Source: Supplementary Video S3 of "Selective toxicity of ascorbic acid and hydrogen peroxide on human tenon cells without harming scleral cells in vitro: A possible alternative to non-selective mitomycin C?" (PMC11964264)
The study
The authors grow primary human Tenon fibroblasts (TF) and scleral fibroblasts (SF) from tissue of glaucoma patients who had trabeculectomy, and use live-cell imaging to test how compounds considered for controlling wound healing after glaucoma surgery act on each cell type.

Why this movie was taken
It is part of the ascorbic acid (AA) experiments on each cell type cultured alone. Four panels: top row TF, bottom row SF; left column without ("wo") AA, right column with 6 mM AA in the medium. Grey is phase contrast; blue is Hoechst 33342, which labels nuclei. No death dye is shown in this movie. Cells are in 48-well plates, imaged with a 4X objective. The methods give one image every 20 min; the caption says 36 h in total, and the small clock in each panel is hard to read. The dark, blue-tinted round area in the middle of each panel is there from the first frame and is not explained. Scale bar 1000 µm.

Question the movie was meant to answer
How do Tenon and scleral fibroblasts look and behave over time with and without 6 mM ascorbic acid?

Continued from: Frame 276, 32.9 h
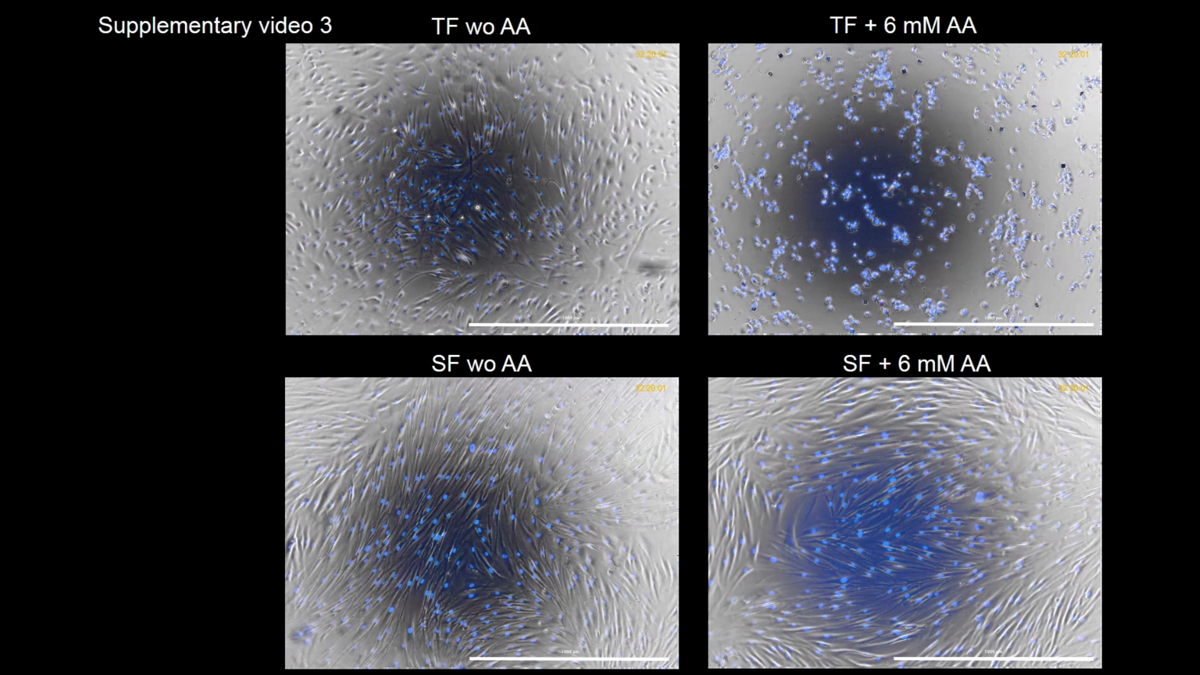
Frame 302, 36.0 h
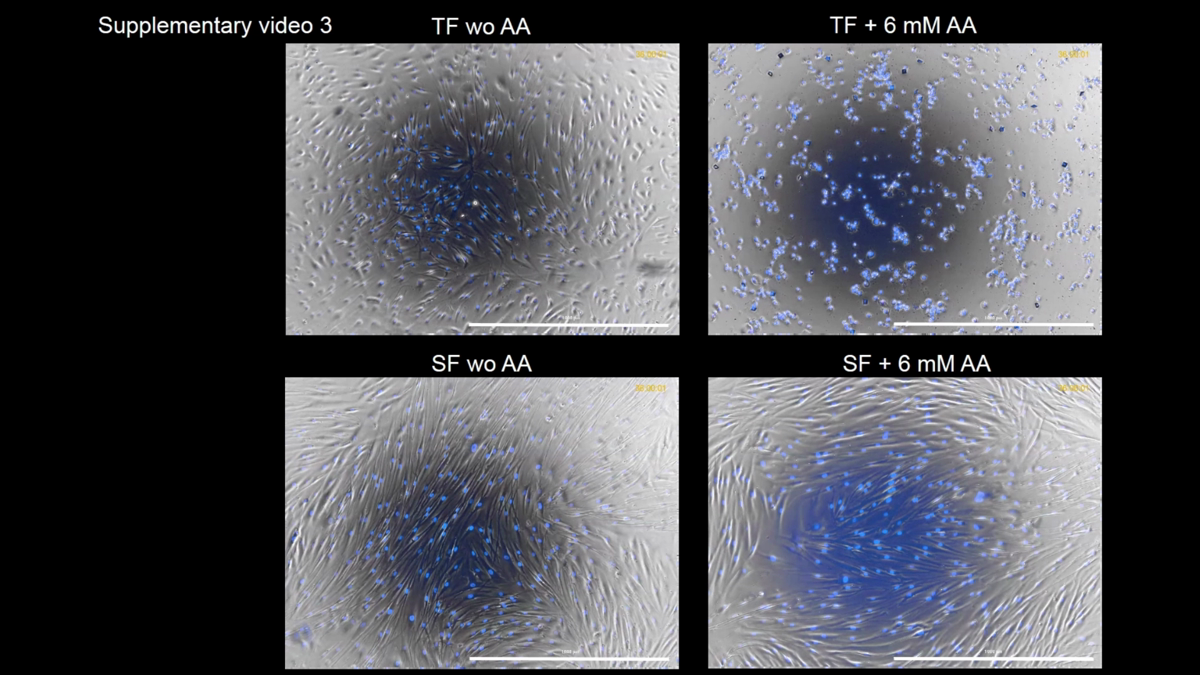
Scleral fibroblasts in 6 mM ascorbate are still moving cells around within their layer as the recording ends, at 36:00 on the panel clocks. The arc of cells across the convergence point fades over the last hour or two, and the streams meet in a sharper tip again. The bent cells have probably straightened or glided aside, so the arc was a passing arrangement in a living layer. Nuclei now move about 12 µm in two hours with or without ascorbate, down from over 20 µm at the start in both, so this late slowing probably reflects crowding, ageing medium or imaging rather than the drug. A few small bright bodies low in the treated layer are too few to suggest late toxicity.

Treated Tenon cells keep the same clumps and never respread, most simply explained by death during the first half-day. The crystals among them reach about 20 µm. Both untreated cultures remain attached.

The study's companion co-culture movies support peroxide as the cause. There, Tenon but few scleral nuclei take up propidium iodide in 6 mM ascorbate, catalase protects Tenon cells from 4 mM, and added peroxide alone reproduces the selectivity. In a shared medium, that points to weaker peroxide handling by Tenon cells more than to different ascorbate uptake.

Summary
Times here follow the panel clocks; the bracketed labels run up to nearly four hours ahead, most at the start. Tenon and scleral fibroblasts hold their shape by pulling with actomyosin on adhesions, which needs ATP and redox balance. Millimolar ascorbate can oxidise in culture and generate hydrogen peroxide, which probably disrupts this; peroxide was not measured here.

At 0:00 all four cultures are attached and spread. Between 1:00 and 4:00 Tenon cells in 6 mM ascorbate retract throughout the layer. They round, are most refractile at about 7 to 8 h, and then dim; the last elongated cells give way by about 10 h. Cell-free ground grows from about 1% to 16% of the field by 12:00. After that they are nearly motionless, and none visibly respreads by 36:00, which strongly suggests death. Crystals appear among them from about 24 h.

Untreated Tenon cells do the reverse: they close their largest bare gap by 12:00 and stay mobile. Scleral cells stay elongated and glide with or without ascorbate, and cells divide in both dishes.

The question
The movie answers clearly for shape and movement, and only partly for survival. Ascorbate at 6 mM makes Tenon fibroblasts retract (4:00), round and clump (8:00 to 12:00), then stay in place without recovery (17:20 to 36:00). Untreated Tenon cells stay attached and rearrange. Scleral fibroblasts remain elongated, aligned and mobile with or without ascorbate, and at least two treated cells divided, at about 15:40 and 16:00.

Killing of Tenon cells is likely, but this movie has no death dye. In the study's co-culture movie at the same dose, Tenon nuclei take up propidium iodide mainly between about 11 and 20 h, while few scleral nuclei are added. Catalase prevents Tenon death in 4 mM ascorbate, and added peroxide reproduces the selectivity, which supports the peroxide explanation.

Treated scleral nuclei moved about 15 µm in two hours against 21 µm untreated at 12:00 to 17:20, and equally by the end. One field per condition cannot tell mild slowing from well-to-well difference, and collagen output and division rate cannot be judged.

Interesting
Square and diamond-shaped crystals grow among the dead-looking Tenon cells to about 20 µm, but not visibly in the scleral dish at the same dose. Their form and growth are clear. Calcium oxalate from ascorbate breakdown, seeded by dead cells, is a guess; Raman spectroscopy and cell-free medium with ascorbate would test it.

Rounded Tenon cells keep the same positions from 17:20 to 36:00. Residual matrix or cell-cell junctions may tether the corpses, which could matter for clearance from a wound. Gentle washing, with fibronectin and N-cadherin staining, would test it.

Scleral cells in ascorbate turn a curved central stream into a wedge by 27:20, with a sharp convergence point at 36:00. This resembles an alignment defect that concentrates contractile stress. I am confident of the pattern, but not that ascorbate causes it, since untreated streams also shift. Orientation mapping across replicate wells and myosin inhibition would help.

Central nuclei shrink by about a quarter in all three living layers over 36 h, and scleral cells slow in both dishes, so neither is specific to Tenon cells or to ascorbate. Crowding, ageing medium, Hoechst with repeated illumination, or focus could contribute. Dye-free and unilluminated controls would separate these.

